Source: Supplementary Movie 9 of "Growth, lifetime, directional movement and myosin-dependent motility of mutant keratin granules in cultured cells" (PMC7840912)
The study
The authors film human MCF-7 breast cancer cells that stably make a fluorescent keratin 14 mutant (EYFP-K14R125C). Mutations at this residue cause the blistering skin disease epidermolysis bullosa simplex, and the mutant protein forms round granules in the cytoplasm. The authors track granules by image analysis and test what affects their behaviour.

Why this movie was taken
To film keratin and myosin together in one cell, before and after a myosin II inhibitor. Green is EYFP-K14R125C; red is transiently transfected mCherry-non-muscle myosin IIB. Single panel, live confocal imaging at 37 °C, projection of 4 focal planes (1.5 µm total height), 3 frames per min, printed clock 00:00 to 33:00 min. The cell is in normal medium for about 7 min, then in medium with 20 µM para-nitroblebbistatin for the rest (a label is printed in treated frames). Scale bar 10 µm. No solvent-only control is shown in this movie.

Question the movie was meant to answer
How do the keratin granules and myosin IIB behave relative to each other, and does either change, or the cell itself, after the inhibitor is added?

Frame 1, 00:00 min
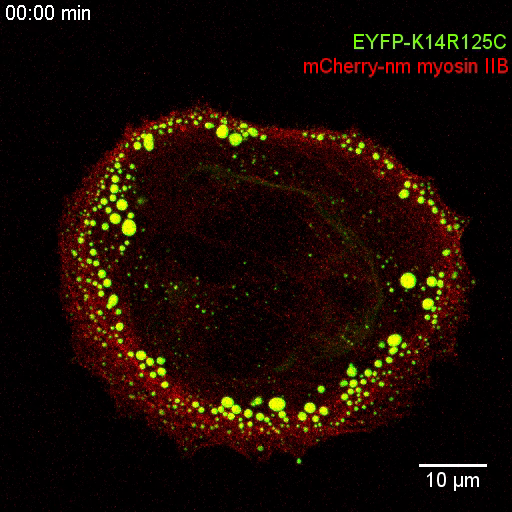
This is a spread MCF-7 epithelial cell, about 60 µm across, whose keratin and contractile systems share the cytoplasm. Wild-type keratins pair and assemble into a continuous filament network, but the R125C change at the start of the K14 rod domain disturbs assembly, so much of the protein collects in granules. In keratinocytes with a different change at the same residue (R125P), particles arose at the cell edge, grew while moving inward, and vanished or joined filaments within minutes; disrupting actin almost stopped the inward movement (PMC7177522). Non-muscle myosin IIB forms bipolar filaments that pull on actin, generating tension. Para-nitroblebbistatin holds myosin in a state that binds actin weakly, so adding it will test whether contractility moves the granules or shapes the cell.

Untreated, the cell holds most granules in a peripheral belt, with many small ones outermost and larger ones, up to about 2.5 µm, mostly on its inner side. That gradient fits growth during inward travel, though one frame cannot show motion. A faint arc of K14 deeper inside is probably residual filament bundles. Myosin IIB is richest in the same peripheral zone, partly as fine fibres along the lower margin, where the edge bows inward between points, suggesting tension; fainter fibres cross the centre of the cell. Granules look positive for both markers, but their intense EYFP may bleed through, so this does not establish myosin binding.

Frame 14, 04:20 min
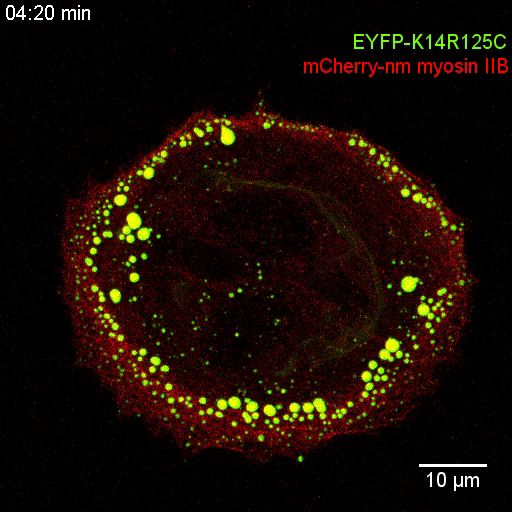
Before any inhibitor, the cell is already remodelling its edge and turning its granules over within minutes. The upper-left margin draws in by 4 to 5 µm and straightens between two points, narrowing its myosin-rich zone, while a tapered spike grows about 4 µm out at the top. Granules beneath the retracting margin move inward at up to about 1 µm/min, probably carried with the actomyosin cortex, although tension elsewhere or weakened adhesion could also cause the retraction. Granules drift inward elsewhere too, at a median near 0.2 µm/min on the right and lower sides, where the margin barely shifts. Inward transport therefore does not need edge retraction, which would fit a standing actin flow.

Neighbouring granules on the left touch and merge into larger bodies, supporting growth by fusion. At the top, one large granule joins a smaller one by about 3 min and stays pear-shaped, so it may relax slowly or be under pull. Beside it, another large granule gives way within 40 s to a dimmer cluster that then fades, consistent with disassembly, though some material could have left the imaged planes. The large innermost granules on the right hardly move, so inward transport seems to slow there.

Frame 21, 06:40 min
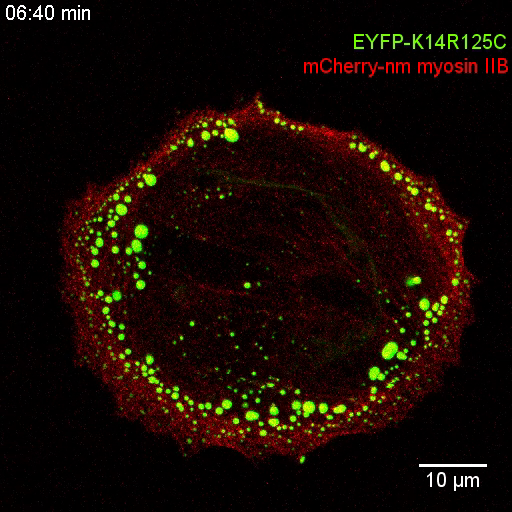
Still with no inhibitor label, the cell keeps building granules and taking them apart side by side, so granule size reflects a balance, not steady growth. On the left, the largest inner granule drifts inward at just under 1 µm/min, while the smaller ones behind it merge. Neighbouring large granules on the lower right also fuse into an oval body, and scattered central specks coalesce into one.

Meanwhile, a granule beside the left cluster breaks into a faint patch and vanishes within about a minute. In the lower belt another large granule fades as many small ones appear just inside it; these may be fragments or newly assembled. Inner granules therefore seem prone to disassembly, perhaps feeding soluble keratin back for reuse. The large innermost granule on the right also shrinks somewhat by 06:20, but its abrupt dimming in the last frame comes with a change across the whole cell and cannot be called disassembly.

In those last 20 s, granules everywhere lose myosin-channel signal and the K14 arc dims, probably from a focus or intensity change, so no myosin need have left them. Until then, granules in the myosin-poor interior carry about as much myosin-channel signal for their EYFP brightness as those in the myosin-rich belt, which favours bleed-through over binding.

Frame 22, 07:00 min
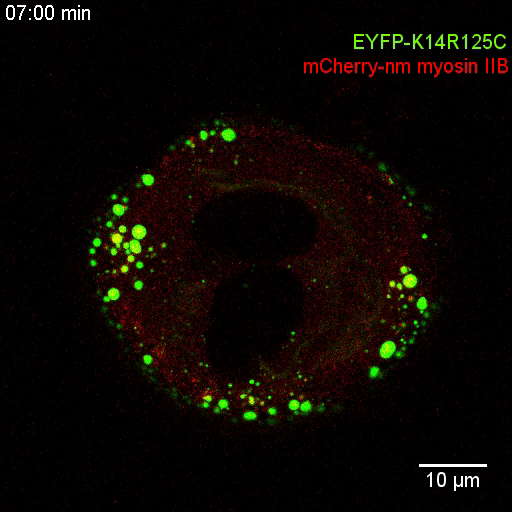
The cell itself probably changed little in these 20 s: the imaged planes now lie higher in it, so its thin, myosin-rich margin drops out of view. Real contraction would have carried granules inward, yet the large ones stay within about half a micron of their places while the outer belt only blurs or disappears. The timing suggests disturbance from the medium exchange, but no inhibitor label is printed yet.

This level shows two dark ovals that exclude both markers, almost certainly nuclei, so the cell is probably binucleate. K14 filaments skirt the upper one, as in a perinuclear keratin cage. Myosin IIB is weaker and more diffuse here, fitting concentration in the flat periphery below.

The inner belt also holds granules higher up. The right inner granule that dimmed at 06:40 is large and bright at this level, so it had mostly slipped out of the imaged planes; granule losses seen only around this exchange need the same caution.

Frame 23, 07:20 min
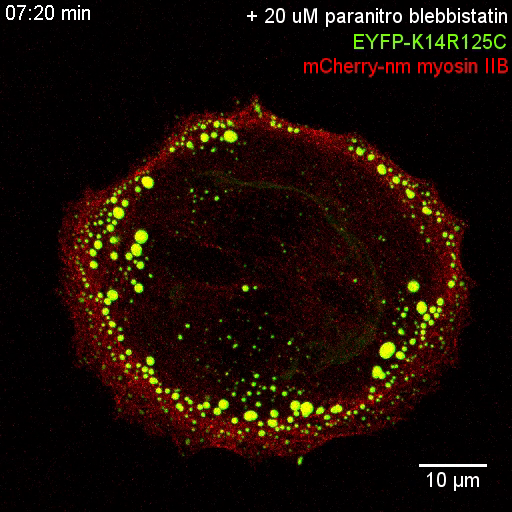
The inhibitor label now appears, but the cell's apparent jump outward is almost certainly not a drug response: the imaged planes have dropped back to its flat base. The myosin-rich margin and outer belt of small granules return all around the cell within 20 s, while the large granules stay within about 1 µm of their places, so the cell has not spread or rebuilt its periphery. The nuclei largely drop out of view, small granules appear in the area beneath them, and fine myosin IIB fibres cross the cell there. The K14 arc sweeps along the right side, probably a filament bundle curving around the nuclei.

The right inner granule is still present at about 1.8 µm, down from about 2.4 µm at the start, so it is shrinking gradually. Granules regain myosin-channel signal almost everywhere at once, too uniformly for new binding, so bleed-through remains likelier.

The edge still bows inward between points, consistent with tension on adhesions. Any myosin inhibition is therefore not yet visible in cell shape, and this frame is the better baseline for judging it.

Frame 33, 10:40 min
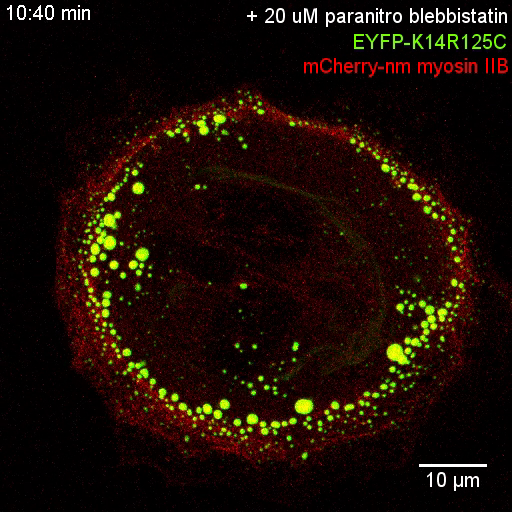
The cell now appears to be losing edge tension and spreading, which fits myosin II inhibition beginning to act. From about 08:00, within a minute of the label, faint material extends past the margin; by 09:00 the bowed, spiky edge is softening, and by 10:40 the upper-left hollow that had retracted before treatment is filled. A myosin IIB band remains behind this new edge there, so myosin is still present; the inhibitor should block its pulling rather than remove it. Actin-driven protrusion probably pushes out the weakly opposed membrane, though without a solvent control the medium change could contribute.

Inward granule drift nearly stops around the whole cell: small granules slow from a median near 0.3 to about 0.1 µm/min and the largest move slightly outward. Beneath the upper-left edge they shift outward by nearly 2 µm, reversing their earlier drift, as expected if the relaxing cortex carries them. Turnover continues: a touching pair on the left fuses and rounds up within about 2 min, and another pair fuses in the lower belt. The large granule at the top shrinks, and the right inner granule dwindles to nothing by about 10:00 with small specks beside it at the same level, good evidence for disassembly.

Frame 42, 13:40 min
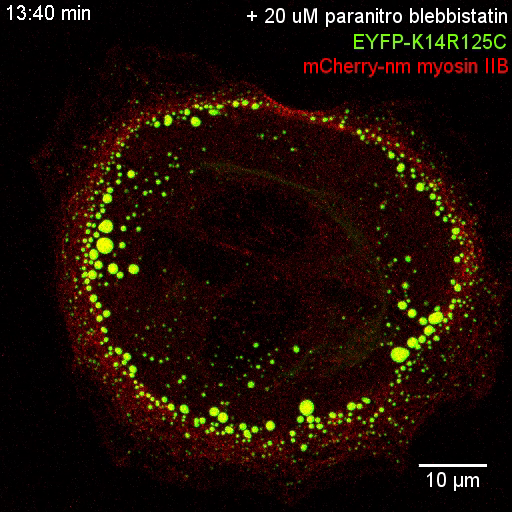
The cell keeps spreading, now by pushing out a thin skirt of cytoplasm on several sides, as expected when actin protrusion meets weakened myosin II pulling. Its visible area is about a third larger than at 07:20. Faint lamellae extend several micrometres beyond the belt at the upper left, bottom and lower right, and small granules lie scattered through the widening lower-right zone. Myosin IIB becomes more diffuse around much of the periphery, but a sharp band still lines the upper-right concavity and fibres still cross beneath the nuclei. Some tension, or at least stable actomyosin, probably survives there.

Inward granule drift stays nearly stalled until about 13:00, perhaps because the advancing edge offsets any rearward flow. Keratin turnover continues without a visible stop. On the left, a large inner granule shrinks steadily and disappears over about 2.5 min, and a second above it follows, while neighbours at the same level stay full-sized. This is good evidence for disassembly. Meanwhile a large belt granule absorbs a small neighbour, and the lower-right pair rounds into one body. Many small granules appear inside the left belt, perhaps reassembled from released keratin, although fragments or inward movement could also supply them.

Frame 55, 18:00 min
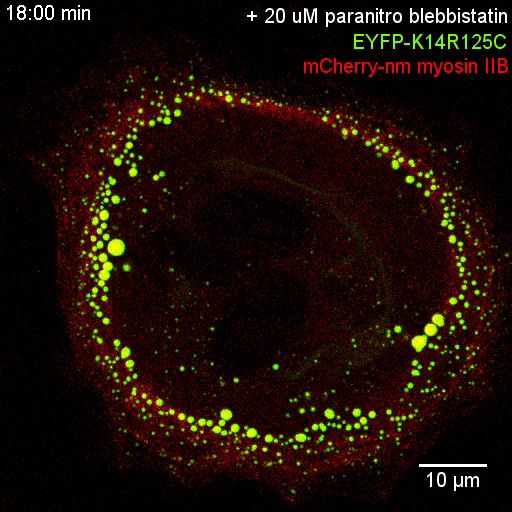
The cell now loses the last strongly bowed stretch of its edge, as expected if myosin II tension is failing there too. The upper-right concavity I took as surviving tension straightens, and its sharp myosin IIB line spreads into a broader band with small granules outside it. The myosin fibres crossing beneath the nuclei also thin out, though a slight upward focus drift, with the nuclei clearer again, could contribute. The lower-right hollow fills.

Inward granule drift resumes from about 14:20 as spreading slows, at a median near 0.4 µm/min for small granules but under 0.2 for the largest. Rearward flow therefore does not need full myosin II activity; actin polymerising at the new edge, or residual myosin, may drive it. The big left granule shares it, at about 0.4 µm/min. Many small granules now populate the upper-left extension; outward carriage or new assembly in the fresh periphery could supply them.

Granule turnover continues. The large innermost granule on the lower right shrinks steadily and is gone by about 15:40, while its belt neighbours fuse into one large body. The big lower granule absorbs a neighbour, then dwindles within about 2 min. These losses are graded beside full-sized neighbours, so disassembly is likely.

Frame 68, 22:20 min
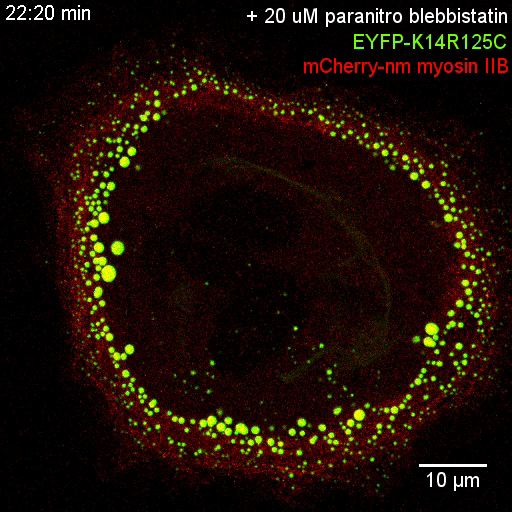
The cell's spreading has nearly levelled off, as if protrusion and the remaining restraints have come into balance. Its outline changes little, except that the upper-left corner pushes out by about 3 µm. Myosin IIB stays in a broad peripheral band, although a thin fibre still shows along the lower-right margin from about 18:40 before blurring. The fibres beneath the nuclei are no longer visible, which fits lost contractile organisation, but focus drift may contribute.

Granule turnover clearly does not depend on continued spreading. Of the three large granules in a row on the lower right, the outermost shrinks and fades in place from about 18:40 and is gone by 20:20, while the one it nearly touches stays bright. The innermost then shrinks to a faint remnant by 22:20 beside the same bright neighbour. This is strong evidence for local disassembly, and shows that it is not confined to the innermost granules. In the lower belt, neighbours fuse into one large body.

The large left granule also shrinks and moves only about 0.3 µm, yet smaller belt granules keep moving inward at about 0.4 µm/min, so its stop is local to the inner boundary. Many interior specks disappear, leaving a sharper inner boundary to the belt, perhaps because they dissolve or leave the imaged planes.

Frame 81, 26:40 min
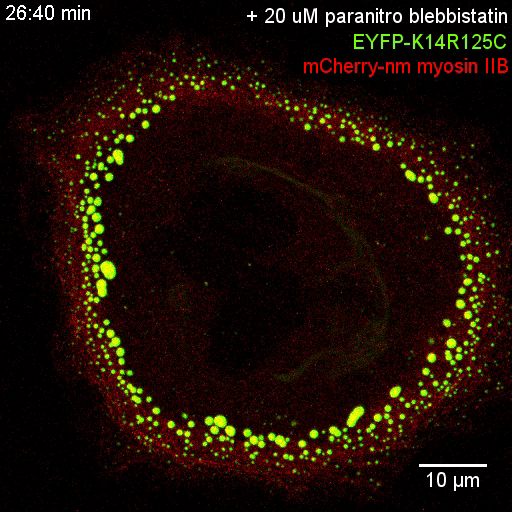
The cell goes on clearing its innermost granules while building new large ones just behind them, so turnover persists almost 20 min into treatment. On the lower right, the bright granules I had contrasted with their shrinking neighbour now shrink in turn, the upper first, leaving a faint remnant by 26:40. The large left granule dwindles and is gone by about 24:00, having barely moved, while two large granules beside it fuse from about 24:20 into the biggest body on that side. Gradual loss beside full-sized neighbours again favours disassembly in place. The interior specks fade too, leaving the belt with a cleaner inner boundary. Smaller belt granules still drift inward at about 0.4 µm/min, so the belt is being resupplied from outside as its inner rim dissolves.

In the lower belt, three touching granules are still distinct at 26:00 but form a rod about 3 µm long by 26:40, so they join faster than they round up.

The cell's spreading remains nearly level, though its upper-left corner creeps outward and gains small granules. Myosin IIB stays peripheral, with faint streaks along the lower-left margin, suggesting that some filaments remain aligned even if inhibited.

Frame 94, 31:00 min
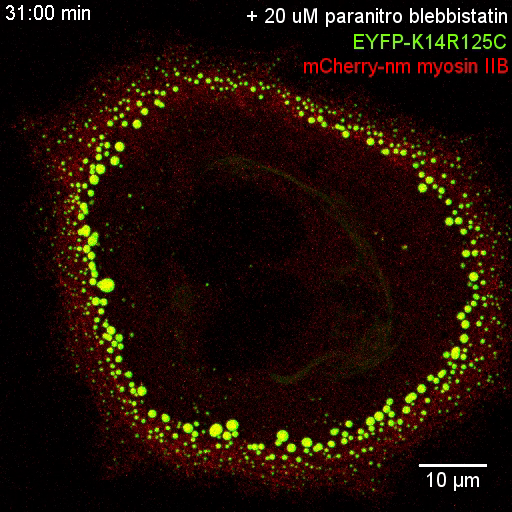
The cell takes apart granules soon after building them, so fusion doesn't protect them from disassembly. The lower-belt rod rounds up by about 28:00, then shrinks steadily and is gone by about 30:40, within some 4 min of forming. On the left, the larger of two neighbours shrinks steadily from 27:20 and is gone by about 29:40, while the one touching its outer belt rounds up, stays bright and begins joining a small granule by 31:00. Those different fates at the same level favour local disassembly over focus drift. The survivor shifts inward by less than 1 µm.

As innermost granules on the right and lower right disappear, the belt's inner boundary moves slightly outward. Smaller granules in the belt still travel inward at about 0.4 µm/min, so dissolution at the inner rim is probably outpacing a supply that has not stopped. Small specks reappear inside the left belt, either fragments or new assemblies.

The cell's outline barely changes. Myosin IIB's lower-left streaks blur into a diffuse peripheral band, probably reflecting further loss of alignment, although a small focus shift could contribute.

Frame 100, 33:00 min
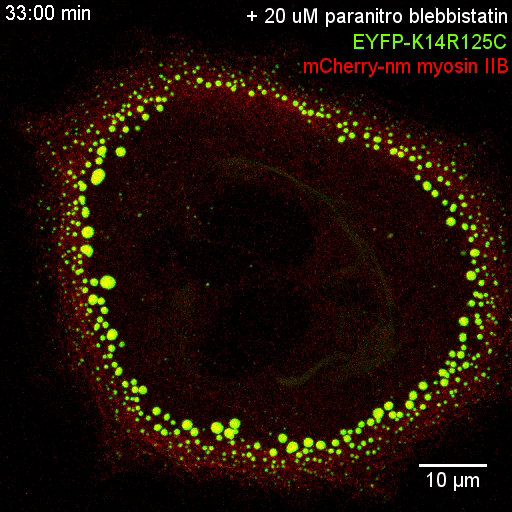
The cell ends the recording still fusing and dissolving granules, 26 min into treatment. On the upper left, two large touching granules coalesce from about 32:20 into an oval body still unrounded at 33:00. Further down, the survivor I was following finishes absorbing its small neighbour and rounds up within 40 s, then moves inward by less than 0.5 µm. Meanwhile, an inner granule beside the upper pair shrinks and is gone by 32:00 while its neighbours stay bright, and one in the left belt dwindles too, again favouring local disassembly.

Small granules in the outer belt still move inward at a median near 0.5 µm/min, while the largest inner ones advance at less than 0.2. The outline holds steady and myosin IIB remains a diffuse peripheral band with faint streaks along the lower left, so some alignment persists.

Overall, weakening myosin II probably relaxed and spread the cell. Inward drift stalled during the spreading and then resumed, and keratin turnover never stopped. One cell without a solvent control cannot prove causation, and bleed-through leaves granule–myosin binding unresolved.

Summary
K14R125C collects in granules near the cell edge, where myosin IIB is also richest. Granules fuse, and those reaching the belt's inner side tend to shrink away, probably returning keratin for reuse. Before treatment, the upper-left edge retracted (by 04:20), and granules drifted inward all around the cell, at a median near 0.3 µm/min and up to about 1 µm/min under that edge. The change at 07:00 was mainly a focus shift, reversed at 07:20.

After the inhibitor label appeared at 07:20, thin lamellae spread from about 08:00 and the bowed edge softened. The last strongly bowed edge straightened by 18:00, and spreading nearly levelled off by 22:20. Myosin IIB lost its sharp edge bands, became a broad peripheral band, and its fibres beneath the nuclei faded after about 14:00. Inward granule drift nearly stopped until about 13:00, then resumed, while fusion and disassembly continued to 33:00. The belt moved outward with the edge, became more continuous, and enclosed an interior with few granules.

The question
The movie answers this partly. Granules and myosin IIB share the periphery before and after treatment, but granules occupy only part of the myosin zone and do not visibly line up along its fibres. Their overlapping signal is probably bleed-through: it follows EYFP brightness whether local myosin is high or low, and granules also look double-positive in the authors' cell expressing an actin reporter instead (Movie 10). Binding is therefore unresolved.

After inhibitor, the cell widens from about 62 to at least 72 µm, its area grows by about half, and its edge bands blur, consistent with lost contractility. Small granules drift inward at about 0.3 µm/min before, 0.1 during spreading and 0.4 later; the largest go from about 0.25 to slightly outward, then 0.2. Drift is thus interrupted, not permanently halted, and only the largest granules stay slower. In the two other treated cells (Movies 7 and 10) the belt or edge hardly advanced, so spreading on this scale is not a constant response; this cell's initial contraction may matter. One cell, a focus disturbance and no solvent control prevent firm attribution to myosin inhibition.

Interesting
Inward drift returns while the inhibitor is still present. Actin polymerisation at the new edge may drive it, or myosin II may be only partly blocked. I am confident of the stall and recovery, which appear on all sides, but not of the driver. Actin speckle imaging at several doses would test this.

The curved K14 bundle persists for 33 min while granules beside it come and go. Filaments may form a separate, more stable pool. I am confident it persists, but not that its subunits exchange slowly; FRAP of bundle and granules would test this.

The belt's inner boundary follows the spreading edge, and interior specks largely vanish by 33:00. Disassembly may depend on distance from the edge or on time since assembly. Moderate confidence, because focus also affects the specks. Tracking full-depth stacks, with solvent controls and cells spread on micropatterns, could separate these.

Touching granules merge and often round up within about 2 min, as the lower-belt rod did, yet some stay pear-shaped or oval. They may be viscous, liquid-like bodies, or soft aggregates held by their surroundings. Fusion is clear; material state is uncertain. Half-granule bleaching and fusion-time scaling with size, with and without inhibitor, would test it.

